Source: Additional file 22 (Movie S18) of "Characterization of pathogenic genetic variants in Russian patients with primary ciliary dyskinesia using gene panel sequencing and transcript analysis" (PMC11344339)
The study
The authors examine 21 Russian families diagnosed with primary ciliary dyskinesia (PCD), combining clinical examination, high-speed video microscopy of airway cilia, gene-panel sequencing and, for some variants, transcript analysis.

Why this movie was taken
It is the ciliary motility record for patient PCD-#18 II1, a 5-year-old girl homozygous for the frameshift c.23_24del (p.Lys8Argfs*16) in DNAL1, which encodes outer dynein arm light chain 1. Ciliated respiratory epithelial cells were collected by brush biopsy (nasal or bronchial; not stated for this movie), suspended in saline and filmed live under a coverslip. Phase contrast, 40X objective, no stain or fluorescent marker. Recorded at 124 frames per second and viewed in slow motion; playback rate not given. No clock or scale bar is evident in the supplied frames. Single panel; the first and last frames look like different fields, so the file may join several clips. The study filmed cilia from the side and from above.

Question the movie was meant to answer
Do the cilia on these cells move, and if so, with what stroke pattern, amplitude and coordination?

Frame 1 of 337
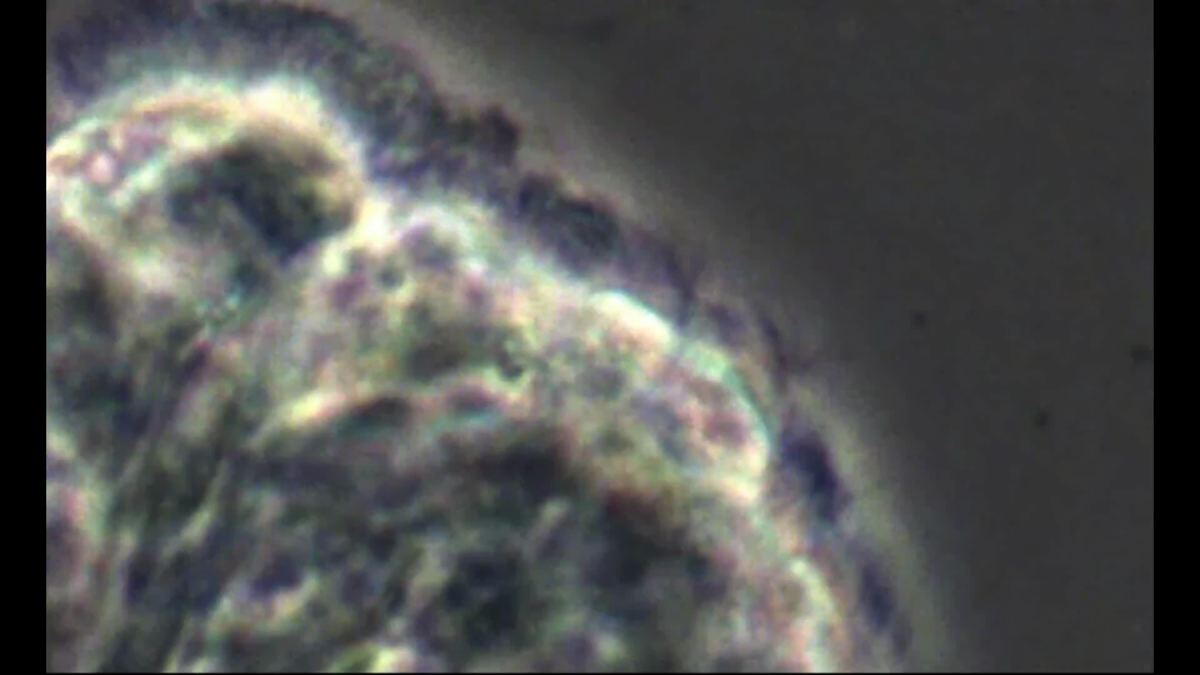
A strip of airway epithelium lies curled in saline, with its multiciliated cells turned outward and their cilia standing on the free edge. Each such cell normally carries a couple of hundred motile cilia. In each cilium, dynein arms on the nine outer doublets slide neighbouring microtubules, and the axoneme turns that sliding into bending. Outer dynein arms supply most of the power and set beat frequency, while inner arms largely shape the bend. Neighbouring cilia then beat slightly out of phase, as a wave that moves mucus.

DNAL1 encodes LC1, a light chain known from other work to sit at the microtubule-binding end of an outer-arm heavy chain. A homozygous frameshift at residue 8 probably removes functional LC1, so the movie tests whether these cilia can still beat on what remains, presumably inner arms.

The cells have built cilia: a dense fringe covers the bulging apical surface of one rounded cell, and shorter or sparser tufts continue along its neighbours. Loss of an outer-arm subunit would be expected to spare ciliary assembly, and this fits. The uneven fringe could reflect clumping, tilt or brushing damage. A single frame cannot separate still cilia from beating ones, so motility remains open.

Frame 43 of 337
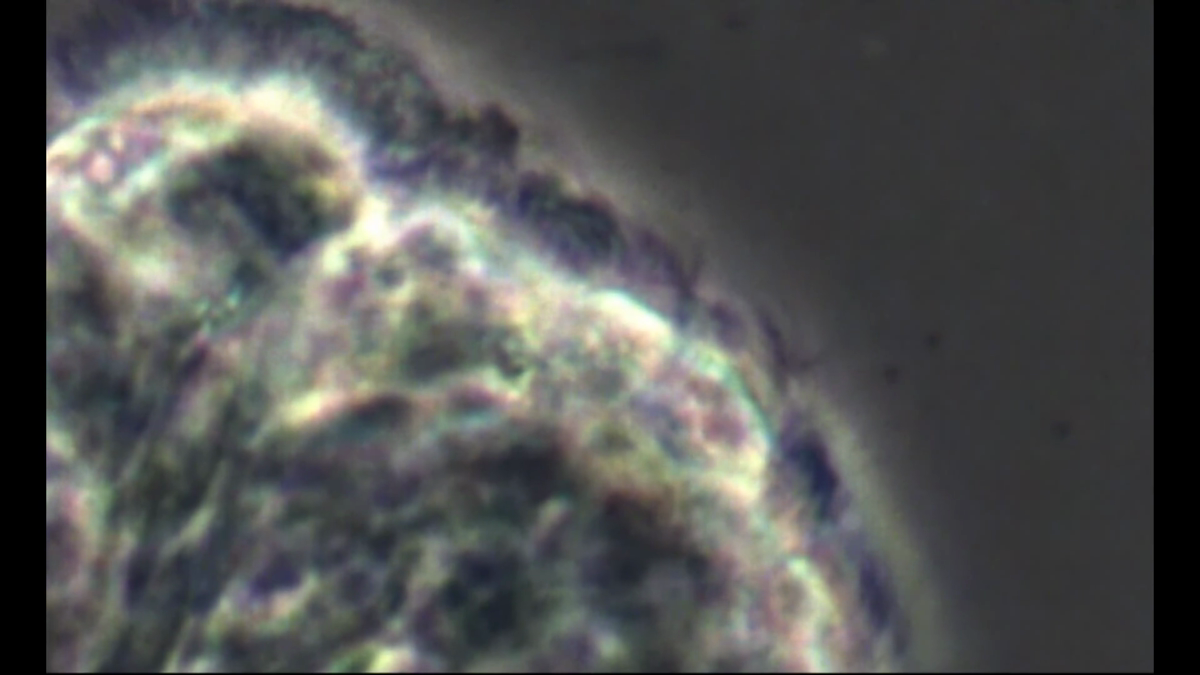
Nearly all the cilia stay still: the dense fringe on the rounded cell and the clumped tufts hold their positions and tilts. If file frames match recorded frames, about a third of a second has passed, time for several beats at the 10 Hz or so typical of healthy airway cilia. Beating would have to match the sampling interval on every cell to look this still.

There is one small exception. At a dark tuft farther along the edge, a shaft leans slightly away from the bundle at about 0.2 s and stays there. A single lean does not show whether the axoneme is bending or being pushed.

Particles in the saline all drift the same general way, along the strip, the one nearest the rounded cell moving most. Since almost nothing beats at the edge, this is probably passive flow under the coverslip.

This favours axonemes that mostly cannot start or propagate bends, probably because losing LC1 impairs the outer arms and the inner arms alone rarely sustain a stroke. Brushing damage or low ATP could also stop cilia.

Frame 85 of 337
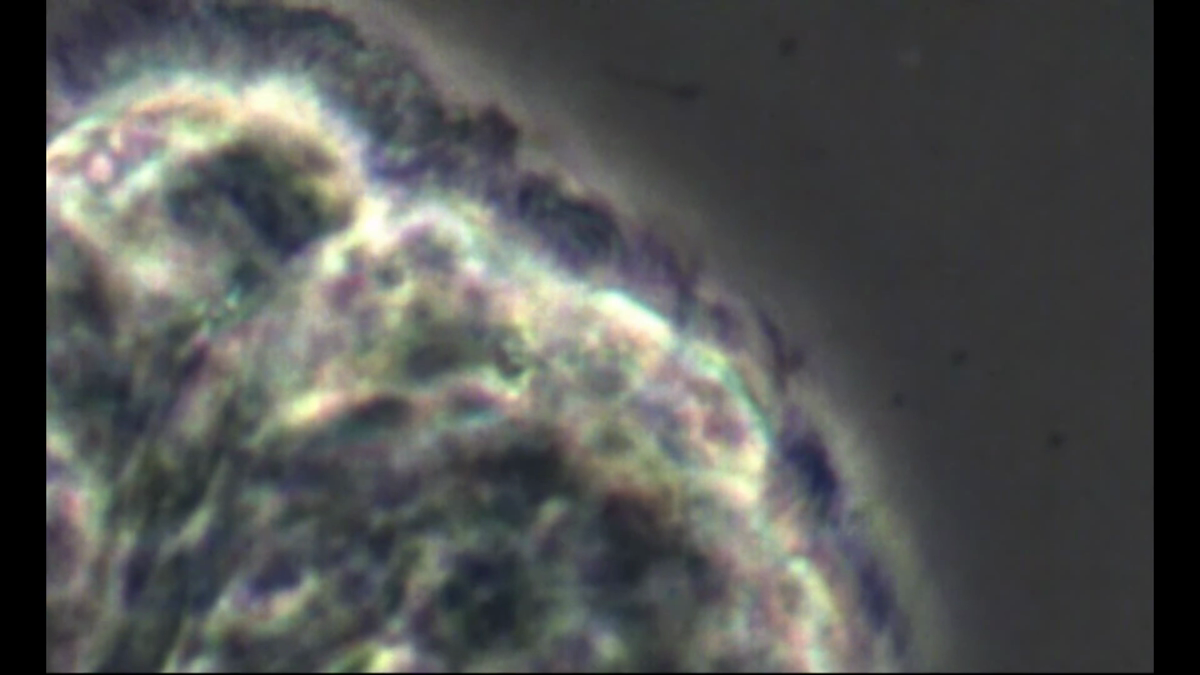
A few cilia now move, slowly and out of step, although the dense fringe and clumped tufts stay still, with no wave between cells. At the dark tuft farther along the edge, the shaft that had leaned out creeps farther from its bundle from about 0.5 s onward. Nearby, a separate cilium that had been lying out over the saline starts to rise toward its neighbours. If file frames match recorded frames, the record spans about 0.7 s.

The cell bodies beneath stay in place, so specimen movement does not explain these shifts. Each takes longer than a whole normal beat. Weak inner-arm bending could produce them, but slow yielding of a sticky or tilted shaft could too.

The saline particles jitter by Brownian motion on top of a steady drift along the strip, faster beside the rounded cell than farther out. The drift continues where no cilia beat, so it is probably passive.

A fringe this still on every cell fits a shared axonemal defect, probably outer arms that cannot work without LC1, better than patchy brushing damage.

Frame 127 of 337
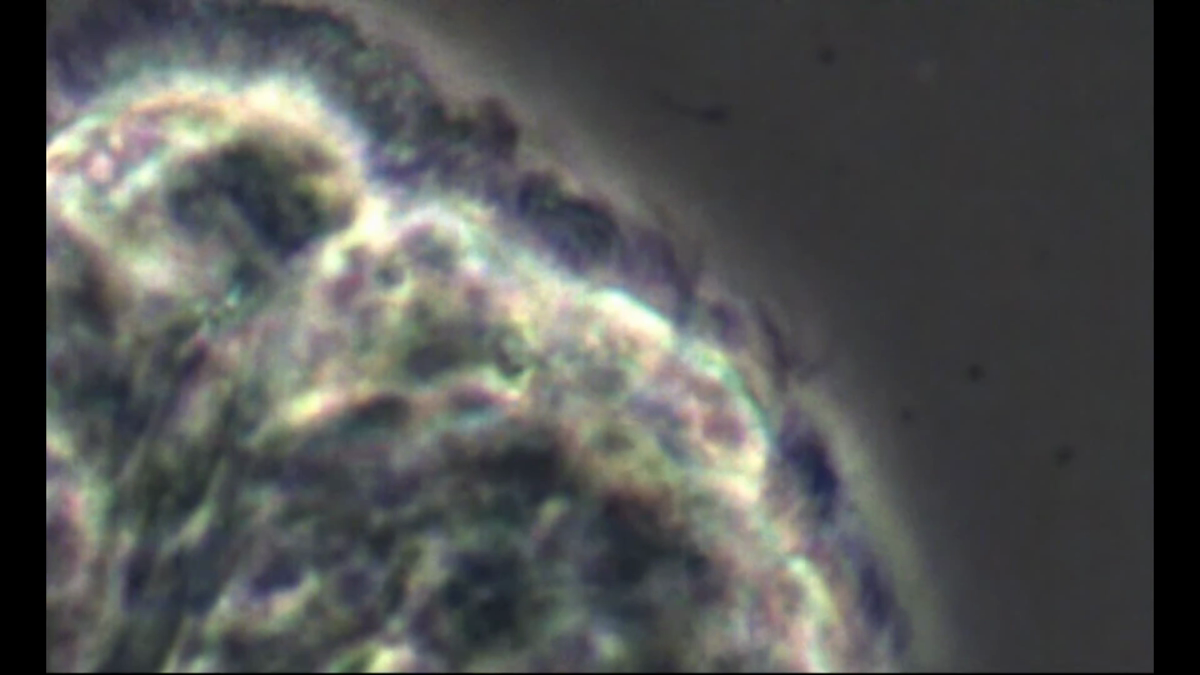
One cilium snaps, showing that some axonemes on this strip probably still generate force. The shaft that had crept out from the dark tuft flicks back against its bundle at about 0.8 s, covering roughly half the depth of the fringe in some 30-40 ms, and then starts outward again. Saline particles do not jump at that moment, so neither a pulse of flow nor missing frames explains the snap. Its speed suggests an active bend, perhaps from inner arms, though sudden release of a stuck shaft remains possible.

The separate cilium nearby folds upright against its neighbours, waits, and swings back out over about 0.1 s. It does not keep time with the tuft shaft, so the two are not coordinated.

The dense fringe and most clumped cilia still hold their shape, about 1 s into the record if file frames match recorded frames, and the cell bodies do not rock. Particles keep drifting along the strip, probably in passive flow. Sparse, isolated strokes amid stillness fit outer arms disabled by LC1 loss, and make complete ATP exhaustion unlikely.

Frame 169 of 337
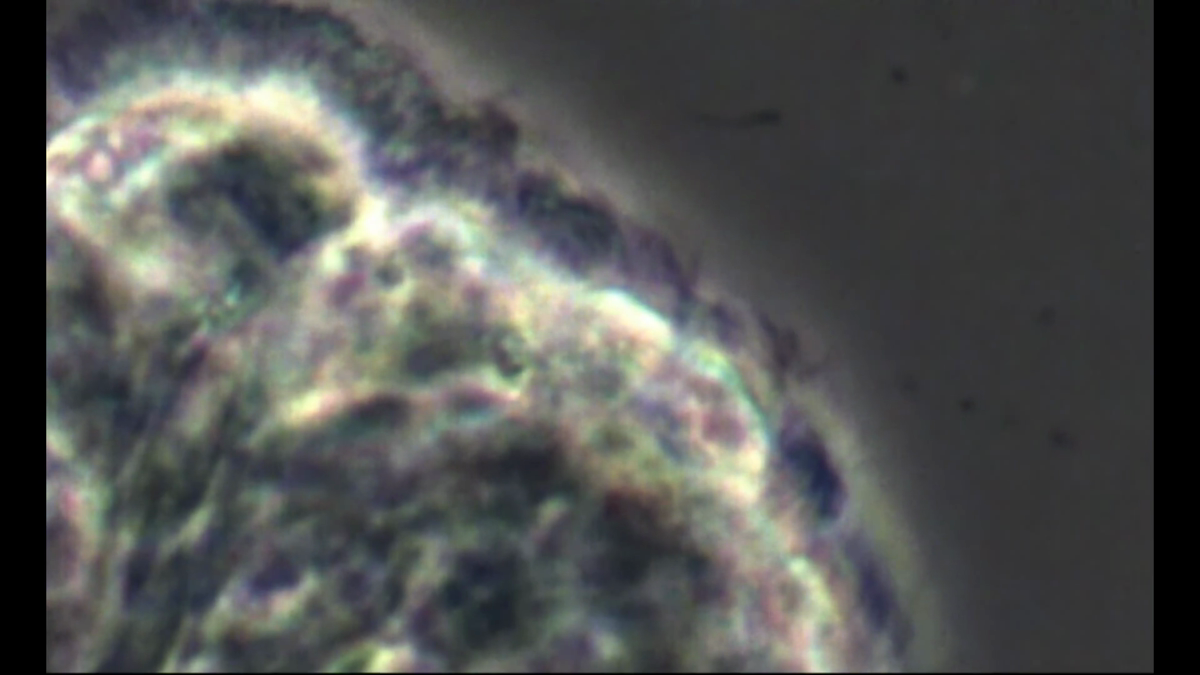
The tuft cilium snaps a second time. After resting away from its bundle, the shaft flicks back at about 1.2 s, again in roughly 40 ms and about 0.37 s after the first snap. Repeating the same slow departure and quick return points to a weak, irregular active cycle, more than to sway or focus, although repeated sticking and release could look similar. The separate cilia nearby also shift, one rising late in the interval, without matching the tuft's timing. A thin shaft also lifts off the clump beside the dense fringe.

The dense fringe and most clumped cilia remain still, so the strip generates no coordinated propulsive stroke, about 1.35 s into the record if file frames match recorded frames.

The particles near the upper fringe keep drifting, now more away from the edge than along it, while one farther out slips back slightly. Uneven seepage under the coverslip probably explains this. One particle carries a thin tail; because its neighbour travels with it, it is probably being carried rather than swimming.

Most axonemes deliver little force without functional LC1, while a few still bend.

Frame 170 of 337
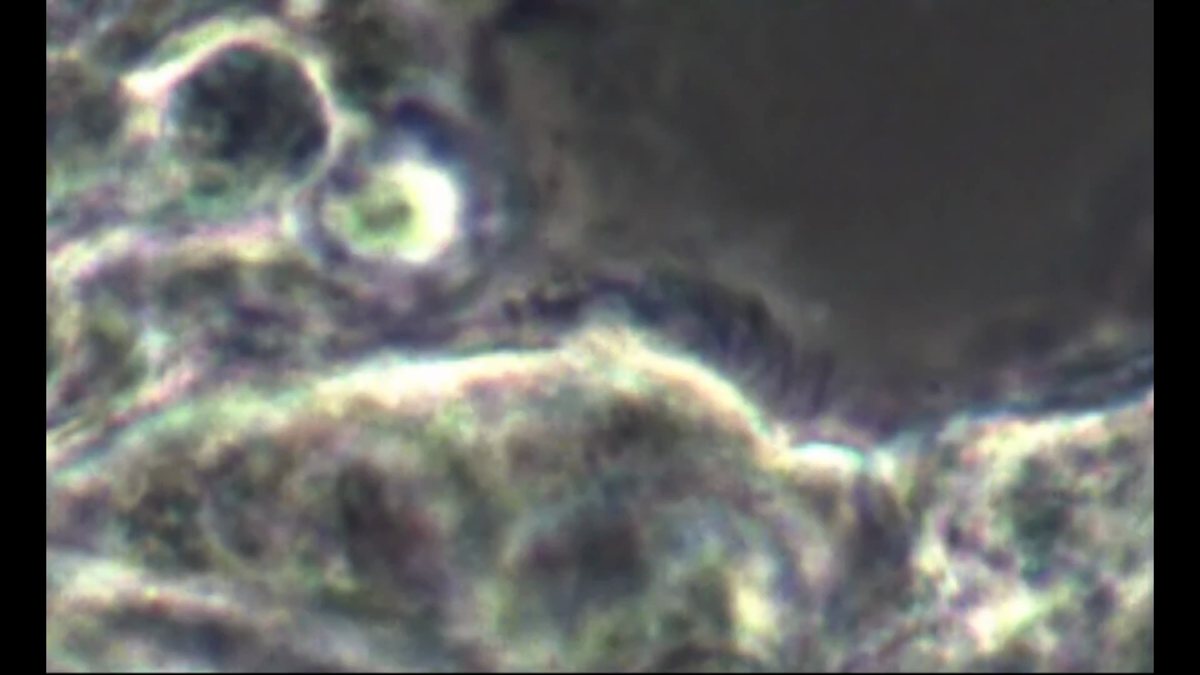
The recording cuts here to a different piece of epithelium, so nothing in the first strip caused this change, and the elapsed time I was counting stops at the cut.

In the new field, multiciliated cells line a bay of open saline. One domed cell carries a fringe over its crest, and on one flank its cilia separate into a comb of roughly parallel shafts. Farther along the edge, a neighbour bears a flatter, less distinct fringe. These cells have therefore also assembled cilia, as expected if losing LC1 affects force generation more than construction. The bright round body nearby may be a rounded or shed cell, perhaps loosened by brushing.

The resolved shafts do not prove stillness, because a short exposure can freeze a beating cilium. Motility here is open again. Stillness on this second patch would weaken local brushing damage as an explanation, though low ATP throughout the sample would remain possible.

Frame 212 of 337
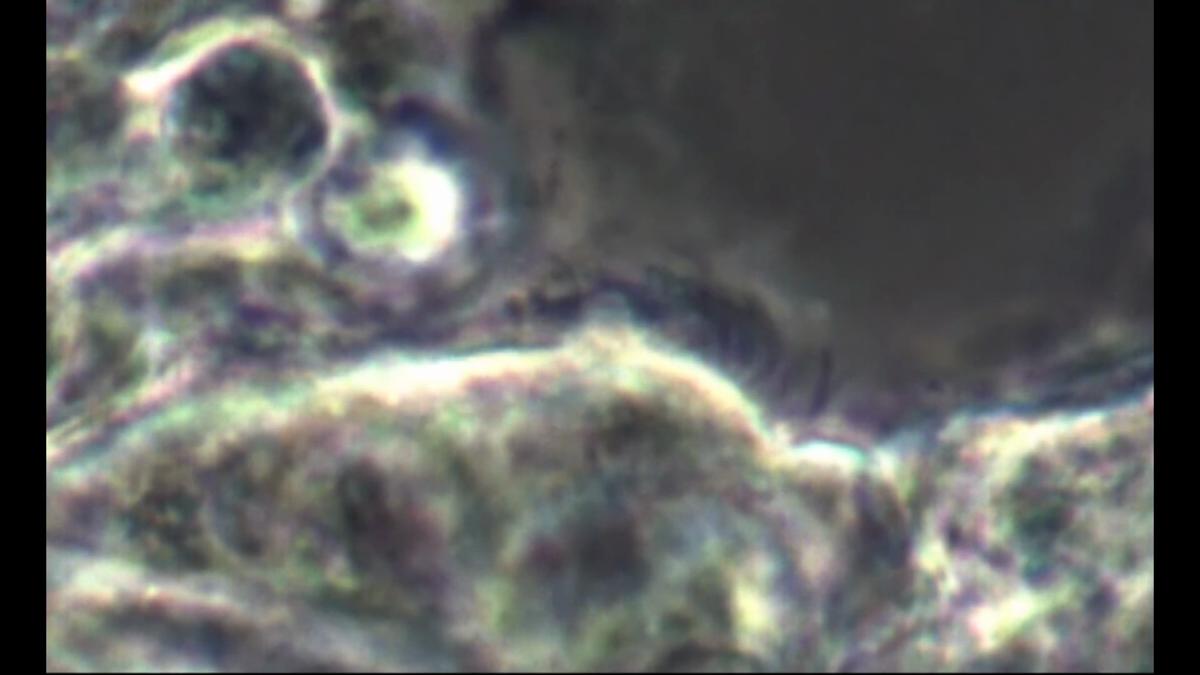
One cilium at the outer end of the flank comb is moving, while most of this patch stays still. Within the first 0.1 s after the cut, its shaft swings in from the saline gap toward its neighbours, taking about 50 ms if file frames match recorded frames. It then rests there for about a quarter of a second and starts outward again as the interval ends. By then it overlaps the outermost still shaft, which is why that shaft looks darker and more distinct.

The cell border stays fixed to within a small fraction of this swing, so specimen shift or refocus is a poor explanation. A weak bend powered by inner arms without working outer arms fits well; passive sway would not obviously give a quick move, a long pause and a return. If it is active, these cells still have some ATP.

The crest of the fringe and the neighbour's flatter fringe largely hold their positions, and no wave passes between the cells. This second largely still patch makes local brushing damage less likely.

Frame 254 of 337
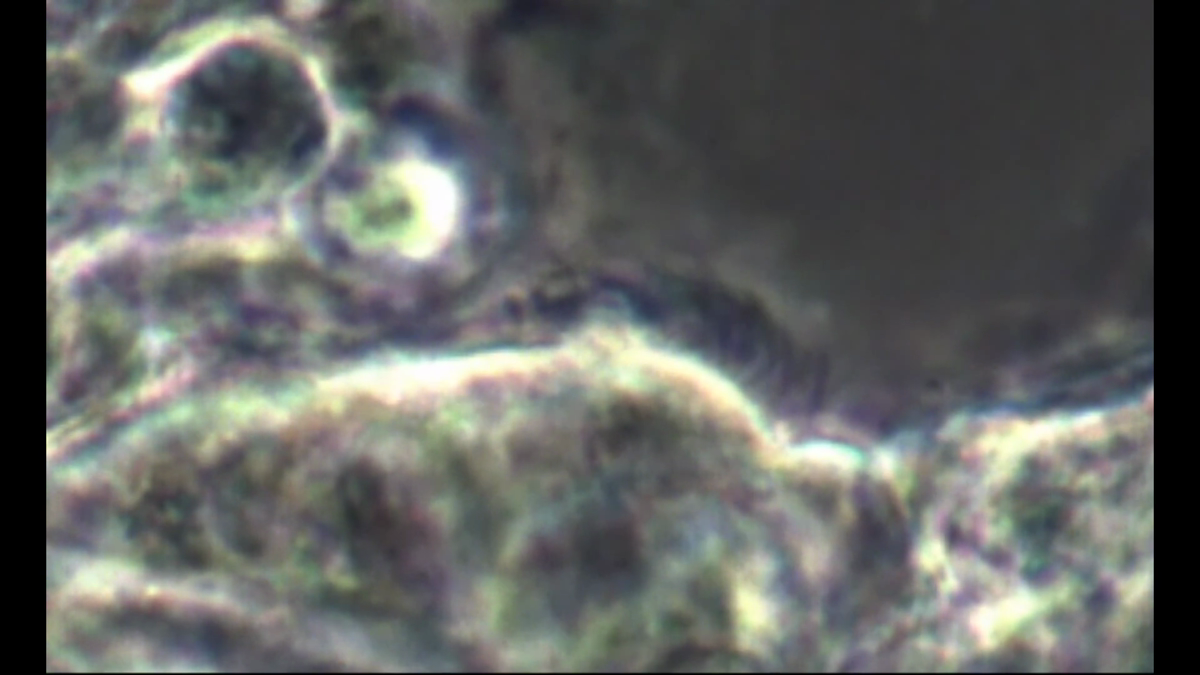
The moving flank cilium completes its outward swing and stays out. It passes the outermost still shaft in the first 50 ms, and its tip then shows briefly as a faint spot over the saline gap, roughly half a shaft length farther out. It does not come back during the rest of the interval, about 0.25 s if file frames match recorded frames. The still shaft it crossed therefore looks less dark again, because it is no longer overlapped.

The cilium has now moved in, paused and moved out, a bend and return far slower than the tenth of a second of a normal beat. That favours a weak active cycle over sway, perhaps one driven by inner arms. The shafts beside it barely follow, so it is not recruiting its neighbours.

The crest and the neighbour's fringe hold their outlines, and no wave crosses the gap between the cells. A speck lying in that gap hardly moves as the cilium swings, so this stroke drives little fluid. That fits outer arms disabled by loss of LC1, though partly reduced ATP is not excluded.

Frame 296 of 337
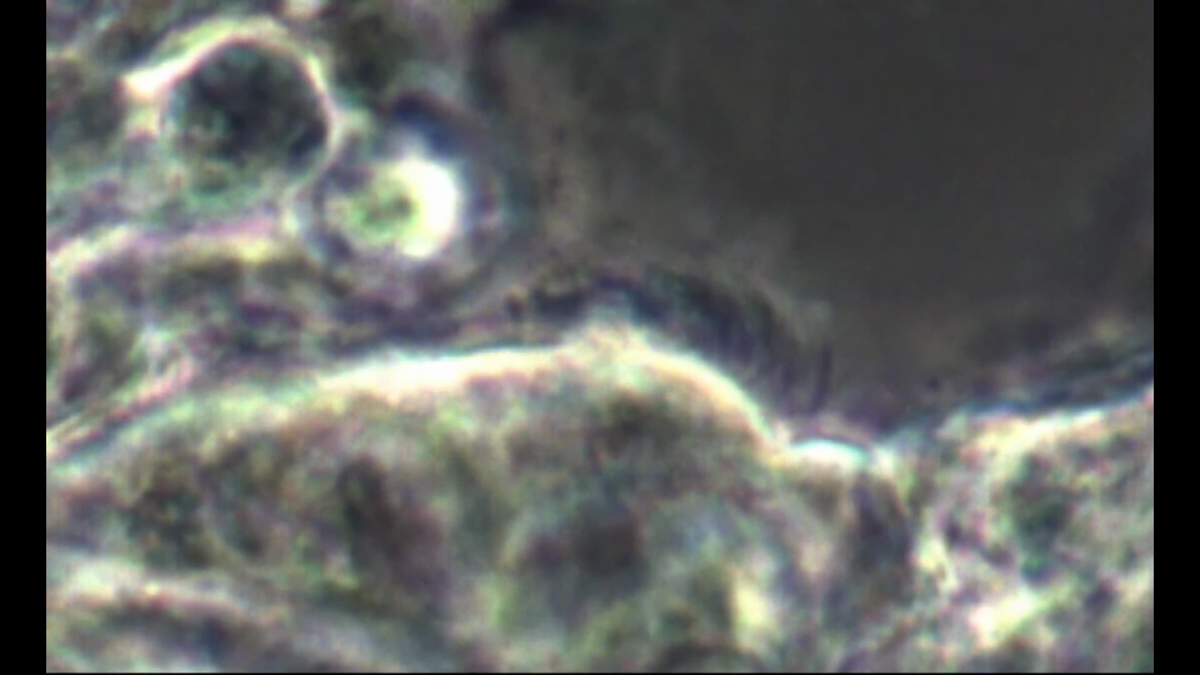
The flank cilium strokes back in. At about 0.73 s after the cut, if file frames match recorded frames, it reappears curved well out over the gap, sweeps toward the comb within about 50 ms, rests beside it for about 0.2 s and starts outward again at the end. It overlaps the outermost still shaft as it passes, which makes that shaft look distinct again.

This inward swing follows the previous one by about 0.7 s. If it is the same cilium, as the matching path suggests, it is beating about 1.4 times per second, against 10 or so for a healthy airway cilium. A repeated swing along one path is hard to explain by passive sway. Weak bending by inner arms remains a good guess, but the movie does not show which arms work.

The crest of the fringe and the neighbour's flatter fringe keep their outlines, and no wave passes between the two cells. The speck in the gap stays almost in place, so a single slow cilium delivers little force to its surroundings.

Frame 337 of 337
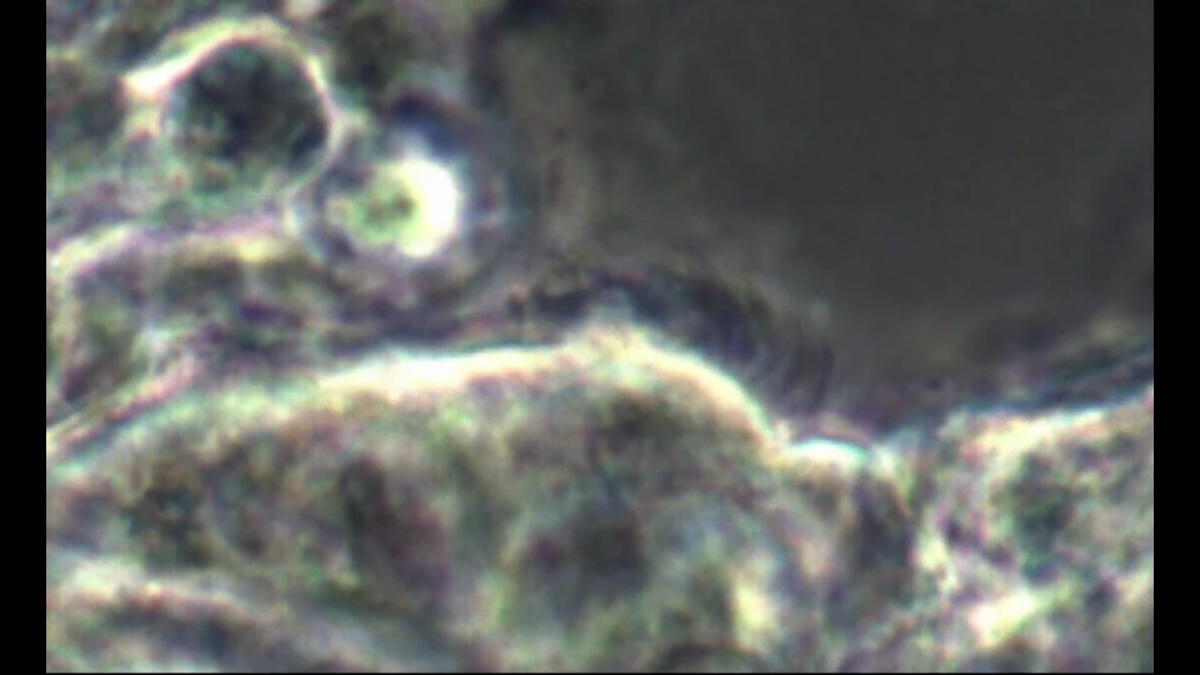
The flank cilium repeats its cycle once more, and a second cilium joins in out of step. The first swings out early in the interval and returns in the last 50 ms, about 0.57 s after its previous return if file frames match recorded frames. Higher on the flank, another tip shifts toward the gap, holds there for about 0.2 s, then flicks back in some 30-40 ms. The crest and the neighbour's fringe hold their outlines, and the speck in the gap stays nearly in place.

So across two patches most cilia are still, while a few make slow, isolated strokes, the clearest at about 1.5 per second. These cilia can bend, but too rarely and too independently to form a wave or move mucus. The pattern fits the predicted loss of LC1. In zebrafish lacking all outer arms, left-right organizer cilia likewise become either immotile or irregular (PMC10139691). The strokes make complete ATP exhaustion unlikely, though reduced ATP could also slow beating. The movie cannot show the arms; electron microscopy or ATP reactivation could.

